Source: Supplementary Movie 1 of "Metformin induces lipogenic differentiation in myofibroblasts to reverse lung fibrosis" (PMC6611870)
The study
The authors use primary lung fibroblasts from patients with idiopathic pulmonary fibrosis (IPF), cultured lung slices and mice to test how the antidiabetic drug metformin and the profibrotic factor TGFβ1 affect fibroblast state, including collagen production and lipid content.

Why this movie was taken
It is the vehicle-treated (solvent only) control in a set of three; the other two movies show cells given recombinant human TGFβ1 or metformin. Live human IPF lung fibroblasts are filmed in a single panel, as brightfield (grey) overlaid with the neutral lipid dye LipidTOX (red, reports neutral lipid such as lipid droplets). The dye was added immediately after treatment, at the start of imaging. Cells were kept at 37 °C and 5% CO2 and imaged every 1 h. The legend gives 68 h in total; the printed clock runs from 0 to about 2 days 17 h (65 h). Scale bar 100 µm.

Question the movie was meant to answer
What happens, if anything, to cell shape and to neutral lipid staining in IPF fibroblasts given vehicle only over this period?

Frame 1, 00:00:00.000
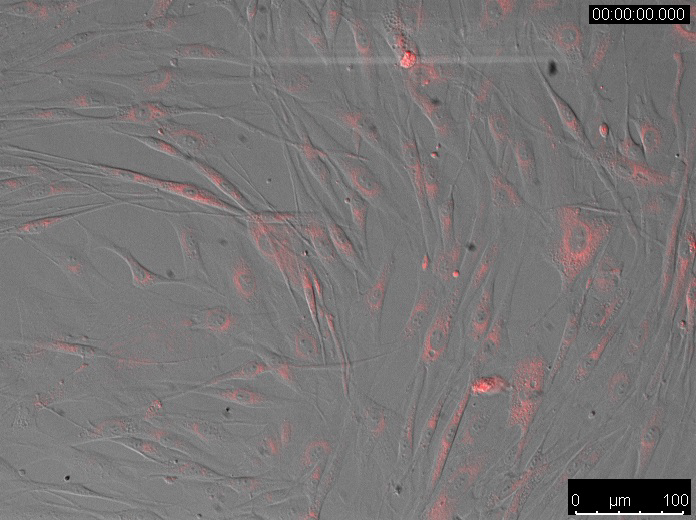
These are fibroblasts from an IPF lung, the mesenchymal cells that make and remodel collagen in the alveolar wall. In other work, lung fibroblasts range between a lipid-storing, lipofibroblast-like state, supported by PPARγ, and a contractile, collagen-secreting myofibroblast state driven by TGFβ1. Neutral lipid, stored as triglyceride and sterol ester in droplets budding from the ER, is therefore a readout of where a cell sits on that range. With solvent only, this culture shows what the cells do without a push either way, including any drift from time in culture or dye loading.

At the start the population is already mixed. Most cells are long, thin spindles running side by side in streams, as crowded fibroblasts typically align, while a few are broad and polygonal, spread flat with granular cytoplasm. LipidTOX signal lies around the nuclei and spares them, where ER and other organelles are concentrated, and it varies from cell to cell. It is mostly hazy or finely granular rather than large, distinct droplets. As the dye has only just been added, this probably combines some stored lipid with early, incomplete uptake and membrane background. A few compact, rounded, intensely stained bodies may be dying cells or fragments, so they are weak evidence of lipid storage.

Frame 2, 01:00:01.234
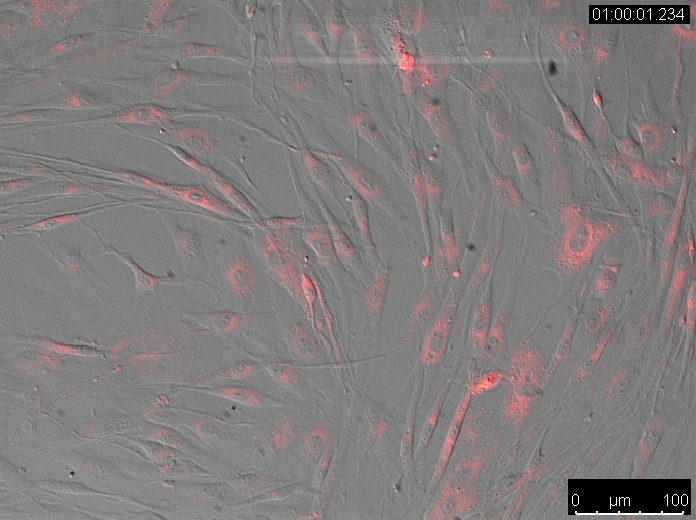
Over the first hour the fibroblasts keep their identities and alignment, and the main change is LipidTOX loading: the stain across the field rises by roughly 45%. The haze around most nuclei is stronger and better defined, most clearly in the broad polygonal cell, where it now forms a crisp rim along one side of the nucleus. A rise this fast and widespread, without new large droplets, probably reflects dye equilibrating into existing lipid and ER-rich membranes rather than new triglyceride synthesis. A small focus shift could also sharpen the rims.

The cells are also crawling at a typical fibroblast pace, shifting by a fraction of a cell length. The granular flat cell has shortened its trailing tail, and a thin curved edge, probably a lamella, has appeared in the open space near the polygonal cell. The intensely stained body beside the granular cell has tilted and reshaped, and another near the upper right has moved and become tapered, so not all of these bodies are inert debris; some may be living cells or retracting processes.

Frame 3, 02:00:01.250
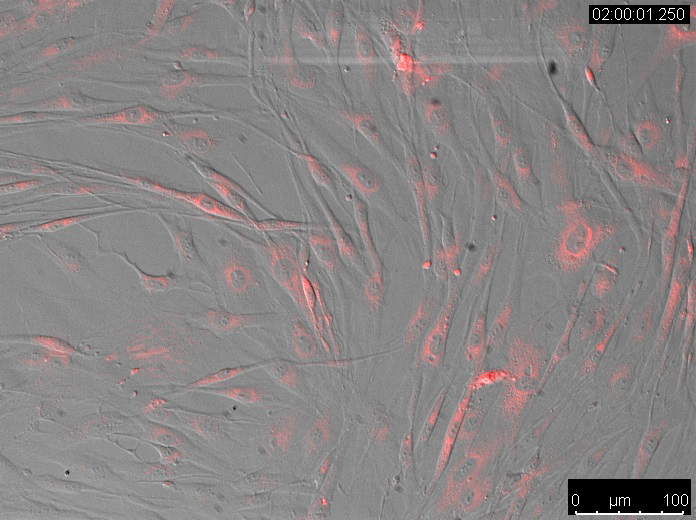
The fibroblasts keep remodelling their shape without a population-wide change in neutral lipid. LipidTOX is no clearly brighter overall than an hour ago and no crop of large droplets has appeared, which fits the earlier rise being mostly dye loading, now probably slowing. In the broad polygonal cell the signal has drawn in: its stained corners are less distinct, and the perinuclear rim now surrounds most of the nucleus. That probably reflects organelles gathering centrally or a slight focus change, rather than new storage.

Movement is mainly along existing cell tracks. The small tapered, stained body at upper right has travelled roughly 25 µm in the hour, so it is probably a living cell or a process being pulled along a neighbour. The intensely stained body beside the granular cell has stretched into an arc, still joined to a spindle, which supports a deformable cell part over inert debris. The granular cell stays flat, with signal either side of its nucleus.

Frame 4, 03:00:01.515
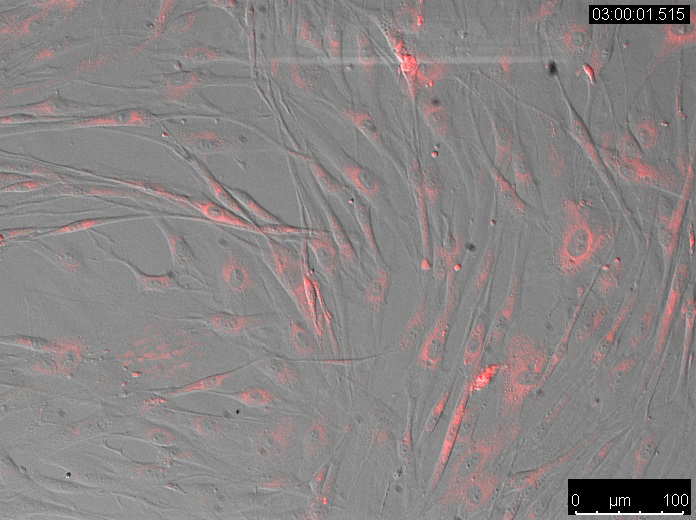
The fibroblasts keep changing shape at their ends while their LipidTOX signal stays broadly level, so a third hour in vehicle gives no sign of population-wide lipid accumulation. The intensely stained arc beside the granular cell has shortened into a compact, lumpy body against its spindle, and its link toward the granular cell has thinned. This probably reflects contractile retraction, with the brightness partly due to thick, gathered cytoplasm rather than extra lipid.

Below the polygonal cell, a stained bar at the tip of a slender spindle process has become two small beads. These could be retracting membrane, shed fragments or clumped debris. The polygonal cell's perinuclear rim is now more even but no stronger, which favours reorganised membranes or focus over new storage. At the left edge, a tapered cell now appears flatter, its nucleus visible within a stained halo, suggesting it has spread. The tapered body at upper right has nearly stopped and curved, so its earlier fast movement was not sustained.

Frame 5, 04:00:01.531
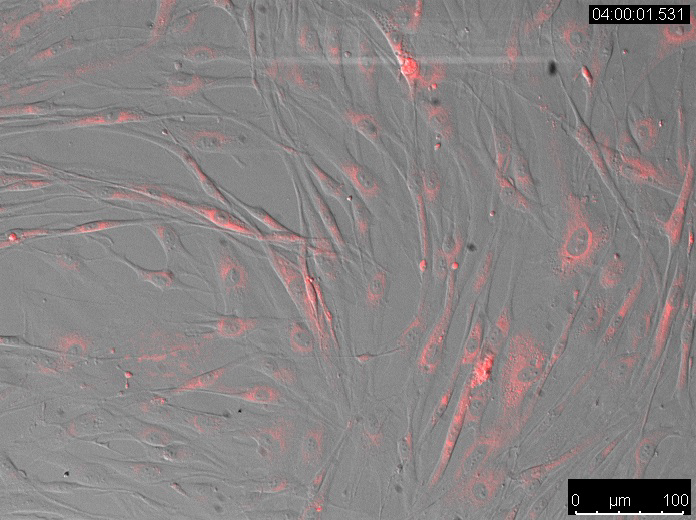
The fibroblasts keep crawling and contracting while their LipidTOX signal stays broadly level, so this fourth hour still shows shape remodelling without population-wide lipid gain. The bright lumpy body has lost its visible link to the granular cell and swung into line with its spindle, which supports retraction of an attached cell part. In the granular cell, the signal now looks more punctate, spread as fine grains through the cytoplasm. This may be small droplets or vesicles coming into focus, and one cell in one frame cannot establish new storage.

Just right of the slender spindle, a stained fibroblast has slid roughly 20 µm along the local cell axis and become narrower, consistent with contact guidance by its neighbours. Near the right edge, a spindle has broadened and put out a short side process, so elongated cells can still change polarity. Only one bead is now clear near the slender spindle's former tip, apparently separate from it, making a loose fragment more likely than a live process. The polygonal cell keeps its perinuclear rim.

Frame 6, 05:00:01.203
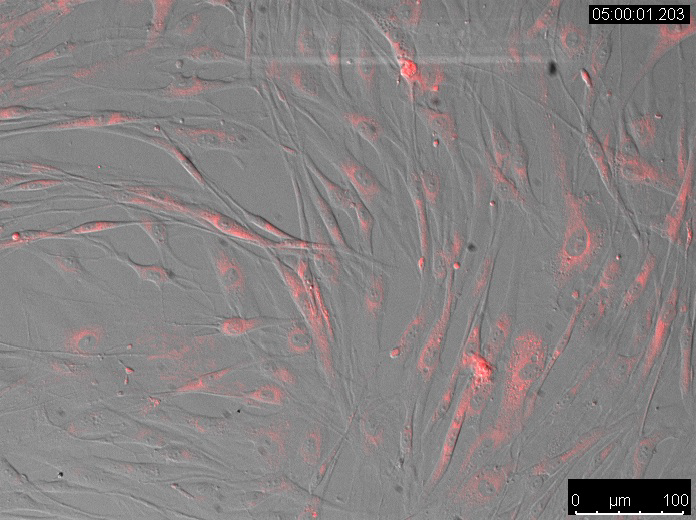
The fibroblasts are repolarising and reeling in their processes, and LipidTOX stays broadly level, so vehicle alone still produces no population-wide lipid gain at five hours. The broad polygonal cell is the clearest case: it has drawn out a long, stained taper on one side of its nucleus, and its rim is now strongest along the opposite flank. Its perinuclear membranes have probably been redistributed as it takes on a front-rear axis, so this spread shape is not fixed.

Left of centre, a fibroblast whose nucleus was plain an hour ago has thickened into a stained body about 20–25 µm across, with its nuclear outline less distinct and fine fibres still tying it to its former edges. This could be early mitotic rounding or simple contraction.

Near the centre, a knob at the end of a thin thread has been pulled roughly 30 µm back toward its cell body, which fits actomyosin-driven tail retraction after adhesion release. The lumpy bright body has tilted again without clearly separating from its spindle. The granular cell keeps its fine puncta, making a momentary focus effect less likely, but they are not obviously larger.

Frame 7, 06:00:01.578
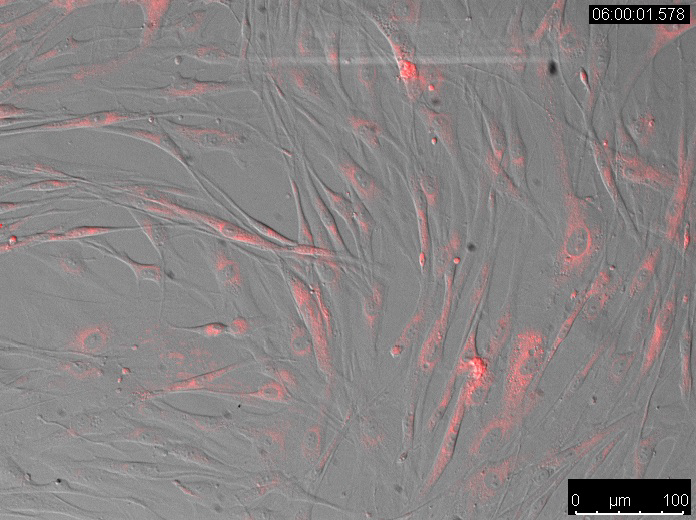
The fibroblasts are still crawling and contracting, with LipidTOX broadly level, so six hours in vehicle gives no population-wide neutral lipid gain. The most striking change is left of centre, where the stained cell that had drawn into a thick body has become two compact bodies of similar size, each about 15–20 µm, lying end to end: a tapered one with a thin tail and a rounder one behind. This is probably a division just completed, since one thickened cell, held by fine fibres at five hours, is replaced by a matched pair on its axis. Condensed chromosomes were not resolved, so overlapping cells sliding apart remain possible. Their brightness probably owes much to thicker cytoplasm.

Below the granular cell, a fibroblast nucleus now stands out within a stained halo where there had been a hazy strip, suggesting a separate flat cell has shifted or spread there. The granular cell keeps its puncta, perhaps slightly coarser, but not clearly as growing droplets. The polygonal cell retains its taper and perinuclear rim, so its new polarity has lasted an hour. The lumpy body remains against its spindle.

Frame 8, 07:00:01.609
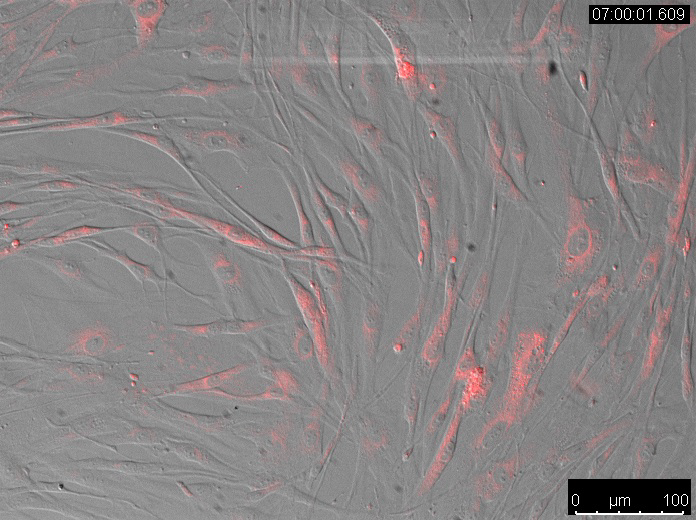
The two compact bodies left of centre have re-elongated within the hour into slender, flatter cells end to end, with thin processes extending outward from the pair. They mirror each other: their nuclear regions lie toward the shared midline and their LipidTOX toward the outer ends. That symmetry, after one thickened cell became two, makes division very probable. Their signal has softened as they flattened, supporting cell thickness as a large part of the earlier brightness.

Elsewhere, the fibroblasts keep reshaping without a population-wide lipid gain. At the upper left, a cell body with a clear nucleus and strong perinuclear stain has crawled in from beyond the field, toward the base of the long stained arm it had already extended; the arm is thinner but still attached. The lumpy body has lengthened along its spindle and looks coarsely granular, so local vesicles or droplets may add to its brightness. The granular cell's puncta are denser and more distinct, with its nucleus partly obscured; this could be modest droplet build-up or cytoplasm thickening as it contracts. The polygonal cell keeps its perinuclear rim.

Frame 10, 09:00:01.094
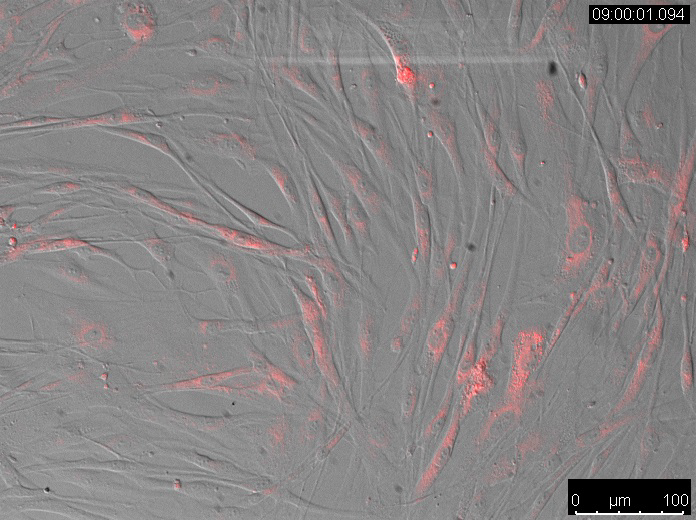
The fibroblasts' LipidTOX signal has begun to fall, by about 15% over two hours, ending the plateau that followed dye loading. The drop spreads across most cells, so bleaching, dye loss or redistribution is at least as likely as lipid use.

The cell at the upper left has moved further into view as a granular body about 30 µm across, with an interphase-like nucleus and nucleoli visible inside a bright perinuclear crescent. Its stained arm is fainter but still attached. The cell is therefore contracted and crawling, with no sign of mitosis. Small clear blebs or vesicles line its far edge.

The granular cell's puncta are now coarser and easier to resolve toward its blunt end. Their persistence since four hours makes real vesicles or lipid droplets more likely. This cell holds its stain while the population dims, but it has not clearly brightened, so clustering of existing lipid fits as well as new storage. The lumpy body has loosened into discrete grains and dimmed, supporting compaction as part of its earlier brightness.

The polygonal cell's rim has weakened while stain remains at both nuclear poles. Near the converging streams, a short spindle has moved roughly 45 µm along its neighbours, most of it in the first hour.

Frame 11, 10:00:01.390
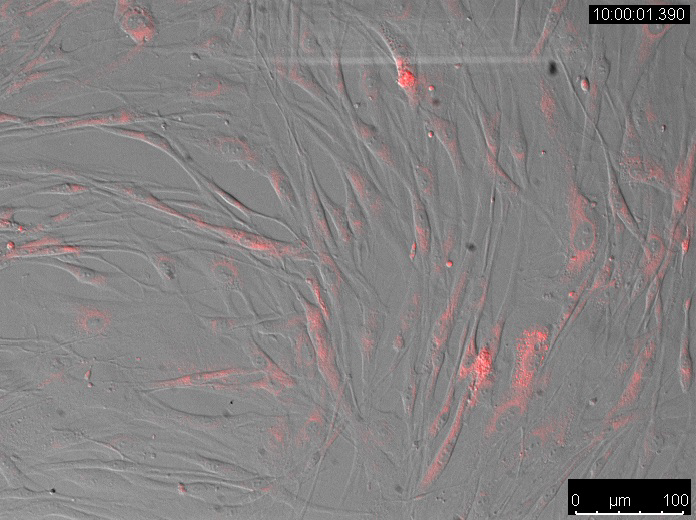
The fibroblasts lose another tenth of their LipidTOX in this hour, so the stain is now more than a quarter below its five-hour level. No crop of new droplets accompanies the fall, and dye loss or bleaching could explain it without lipid use.

The upper-left fibroblast keeps its single interphase nucleus inside stained cytoplasm, with its faint arm still attached, and has crept slightly further into the field. It remains a contracted, migrating cell.

Shape is changing just as quickly elsewhere. Left of the lumpy body, an oval cell with a bright perinuclear halo has become a slender spindle along its neighbours within the hour. Its LipidTOX has spread out and softened, consistent with the same organelles redistributing through a longer cell. The lumpy body has gone the other way, gathering its loosened grains into a narrower, brighter mass, which again links its intensity to compaction.

The granular cell's puncta now fill more of the cell body around its nucleus and hold their stain while the rest of the culture dims. That strengthens the case for real vesicles or droplets, though modest storage, redistribution and slower dye loss remain hard to separate.

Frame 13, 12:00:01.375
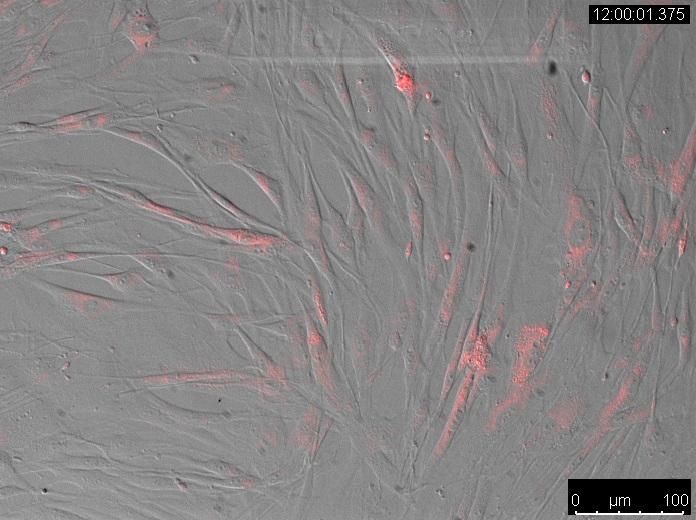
The fibroblasts are still switching between flat and elongated shapes, and after 12 hours in vehicle their LipidTOX has fallen by about a fifth in two hours, to a little over half of its five-hour level. The haze thins across the whole culture, so bleaching or dye loss is a likely cause and lipid use cannot be separated from it. At the lower edge of the open area on the left, a flat cell with a stained ring around its nucleus has polarised into a long wedge with a sharp edge, its body shifting roughly 15–20 µm. The flat cell right of the upper-left fibroblast has likewise lost its ring for a narrower streak, probably organelles realigning along a new axis.

The lumpy body has loosened again into a broader, dimmer cluster of grains, so its compaction looks reversible. The granular cell's puncta now stand out as separate grains, with less haze between them. That supports discrete droplets or vesicles, but not an increase in total lipid. The polygonal cell keeps its rim while its stained lower end extends toward the adjoining spindle, continuing its elongation. The upper-left fibroblast has become more angular, with processes still extended and bubble-like bodies at its upper edge.

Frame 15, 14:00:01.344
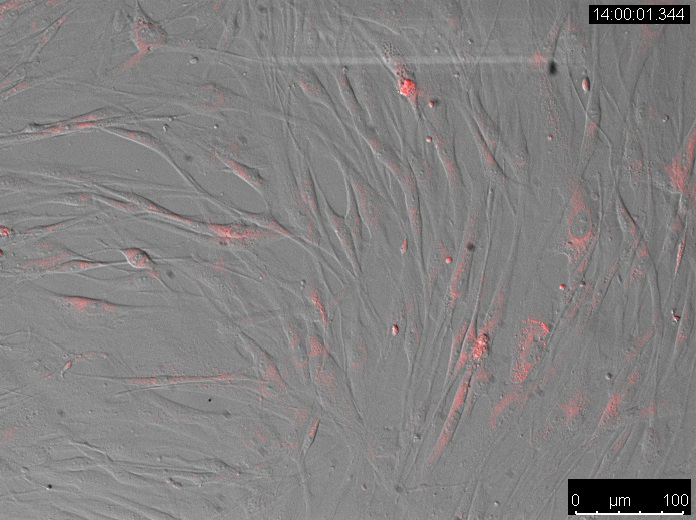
The fibroblasts keep contracting and re-extending while LipidTOX drops by more than a quarter in two hours, to about two fifths of its five-hour level. Bleaching, dye loss or redistribution could explain so general a fall as well as lipid loss.

In the granular cell, the puncta now border a clearly visible nucleus, with a bright edge at its blunt end and less stain over its centre. The cell has probably flattened or shifted its vesicles outward, and its total signal is now falling too. Its lower margin is now sharp, so the stained strip beyond may belong to a neighbour. The lumpy body has compacted again, first narrowing by 13 h and then further, repeating its reversible cycle.

At the left, a fibroblast in the horizontal stream has gathered into a body about 30 µm long in the last hour. A nucleus with nucleoli and side processes remain visible, favouring contraction over mitotic rounding. The wedge-shaped cell below has narrowed and stains more strongly around its nucleus, consistent with thicker cytoplasm. The polygonal cell keeps a weaker rim.

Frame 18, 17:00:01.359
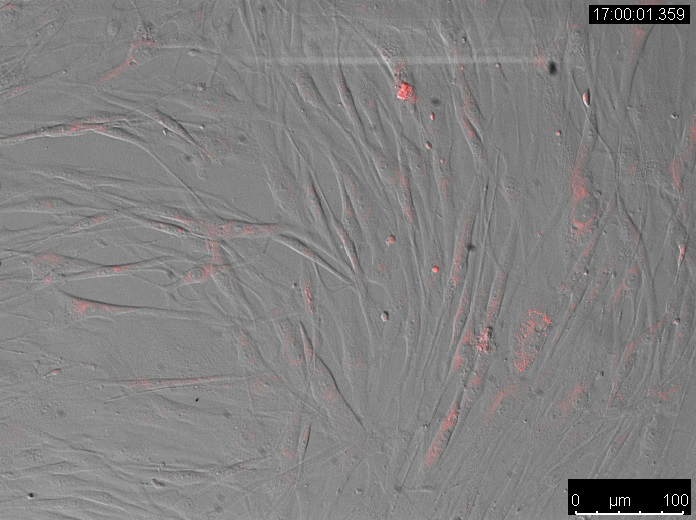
The fibroblasts keep contracting, crawling and re-extending while LipidTOX falls by nearly two fifths in three hours, to about a quarter of its five-hour level. The puncta in the granular cell and the compact bright body at upper centre stay distinct, and the latter fades much more slowly than the rest. Dye may be leaving membranes faster than neutral lipid stores, although the bright body also began near the limit of the display, which would hide some of its early loss.

The body contracted in the left stream at 14 h had re-elongated within an hour, with no daughter pair seen, supporting contraction over mitosis. Nearby, a stained fibroblast arm appears across the stream by 16 h, and at 17 h it leads to a nucleus with a faint perinuclear ring. This is probably a repolarising cell, although two overlapping cells are possible.

The polygonal cell's nucleus has advanced roughly 15 µm toward its taper as the opposite end shortened, so its elongation now looks like migration. The lumpy body has dimmed while staying compact; as stain is falling everywhere, this says little about its shape or contents. The upper-left fibroblast flattens late, between 16 and 17 h, into thin arms.

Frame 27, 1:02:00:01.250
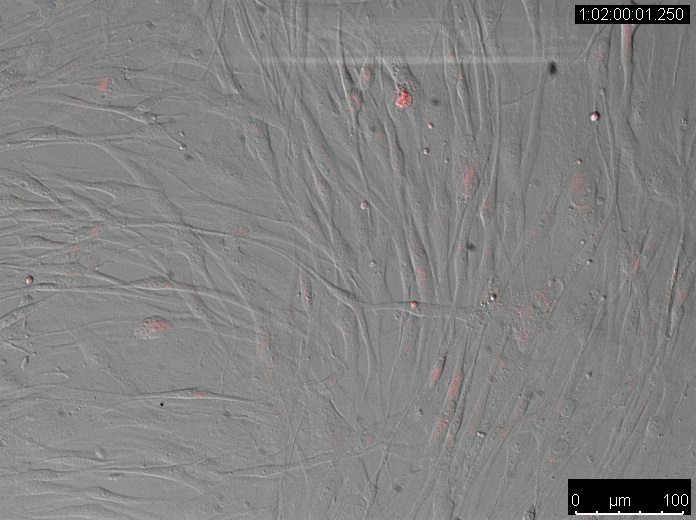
Two fibroblasts have very probably divided in this interval, the clearest evidence of proliferation so far. Left of the lumpy body, a cell was still a stained, attached wedge at 23 h; by 24 h two equal rounded cells, each about 15 µm, lay touching, as in late cytokinesis. Within the next hour they had respread into two short stained spindles roughly 90 µm apart on the same axis. Beside the upper-centre body, another cell rounds to about 20 µm at 25 h and is replaced at 26 h by two smaller stained cells on opposite sides. Vehicle-treated cells thus cycle while crowded.

A fibroblast from the left stream has pushed a long process across the vertical one, slowly until 24 h and then by roughly 90 µm, so alignment guides but does not confine these cells.

Neutral lipid still shows no gain, and overall stain is now about a tenth of its five-hour level. The granular cell's puncta and the polygonal cell's rim have faded, the latter after losing its taper, so its migratory polarity was temporary. The lumpy body has largely dispersed, leaving small beads, whereas the upper-centre body fades several times more slowly than its neighbours, making uniform bleaching or focus loss an incomplete explanation.

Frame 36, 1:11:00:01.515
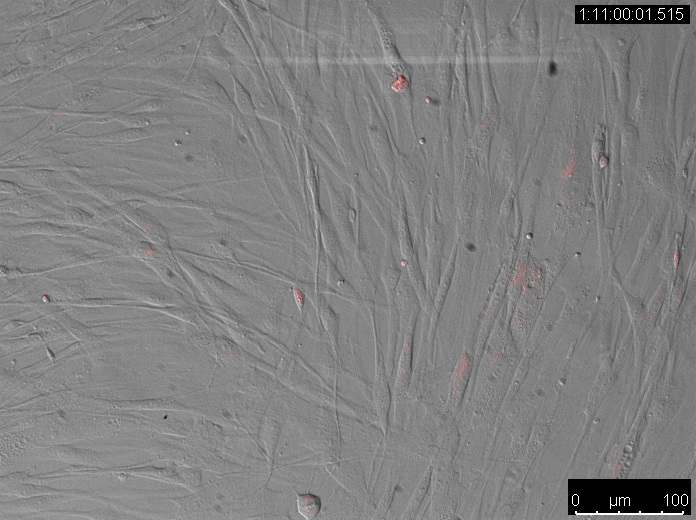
After 35 hours in vehicle the fibroblasts still show no neutral lipid gain, and few cells now hold visible LipidTOX. A stained cell in the open area on the left thins into a spindle by 29 h and then fades, consistent with spreading of its contents, dye loss or lipid use. The upper-centre body dims too, but more slowly, and is a grain-packed tip on a tapered, vacuolated cell, so its signal probably belongs to that cell.

Several fibroblasts contain clear vesicles with little stain, most obviously a spindle at lower right. These are more likely swollen endosomes or lysosomes than lipid droplets, though depleted dye could hide lipid.

The long process crossing the vertical stream had withdrawn by roughly 90 µm by 28 h, so that crossing was temporary; left-stream cells now sweep diagonally toward the convergence. At the bottom edge, a cell about 25 µm across has rounded within the last hour, still tied down by fine fibres. An unstained band crosses its middle with LipidTOX on both sides, as expected if chromosomes on a metaphase plate exclude the lipid-rich cytoplasm, so this is probably mitosis.

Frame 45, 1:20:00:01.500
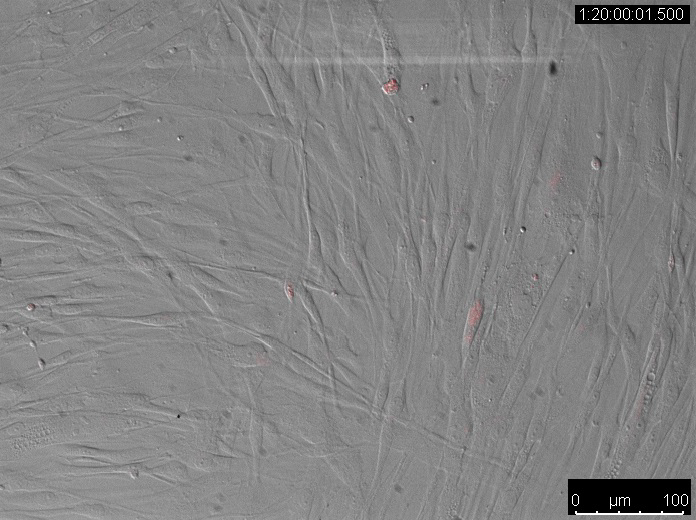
The fibroblasts divide, crawl and contract along their streams to 44 h, with no population-wide neutral lipid gain. The rounded cell at the bottom edge gives way at 36 h to two attached cells, one above the other, and the upper one then crawls away, so it very probably divided. In the left stream, a second cell rounds to about 20 µm at 37 h, anchored by fine fibres. At 38 h two smaller cells sit on either side of its place, and by 40 h they have moved apart along the stream, a second probable division.

Near the converging streams, a stained cell travels roughly 50 µm, shortening into a bright, sharply bounded spindle by 40–41 h. It then flattens and its LipidTOX softens, consistent with transient contraction concentrating existing contents.

In a granular flat cell right of centre, most stain fades between 35 and 38 h while its grains remain visible in brightfield. They could be poorly stained vesicles or dye-depleted droplets, so loss of LipidTOX alone does not prove lipid consumption. The vacuolated lower-right spindle moves along its neighbours by about 70 µm with its vesicles intact, arguing against imminent death. The upper-centre cell keeps its stained tip.

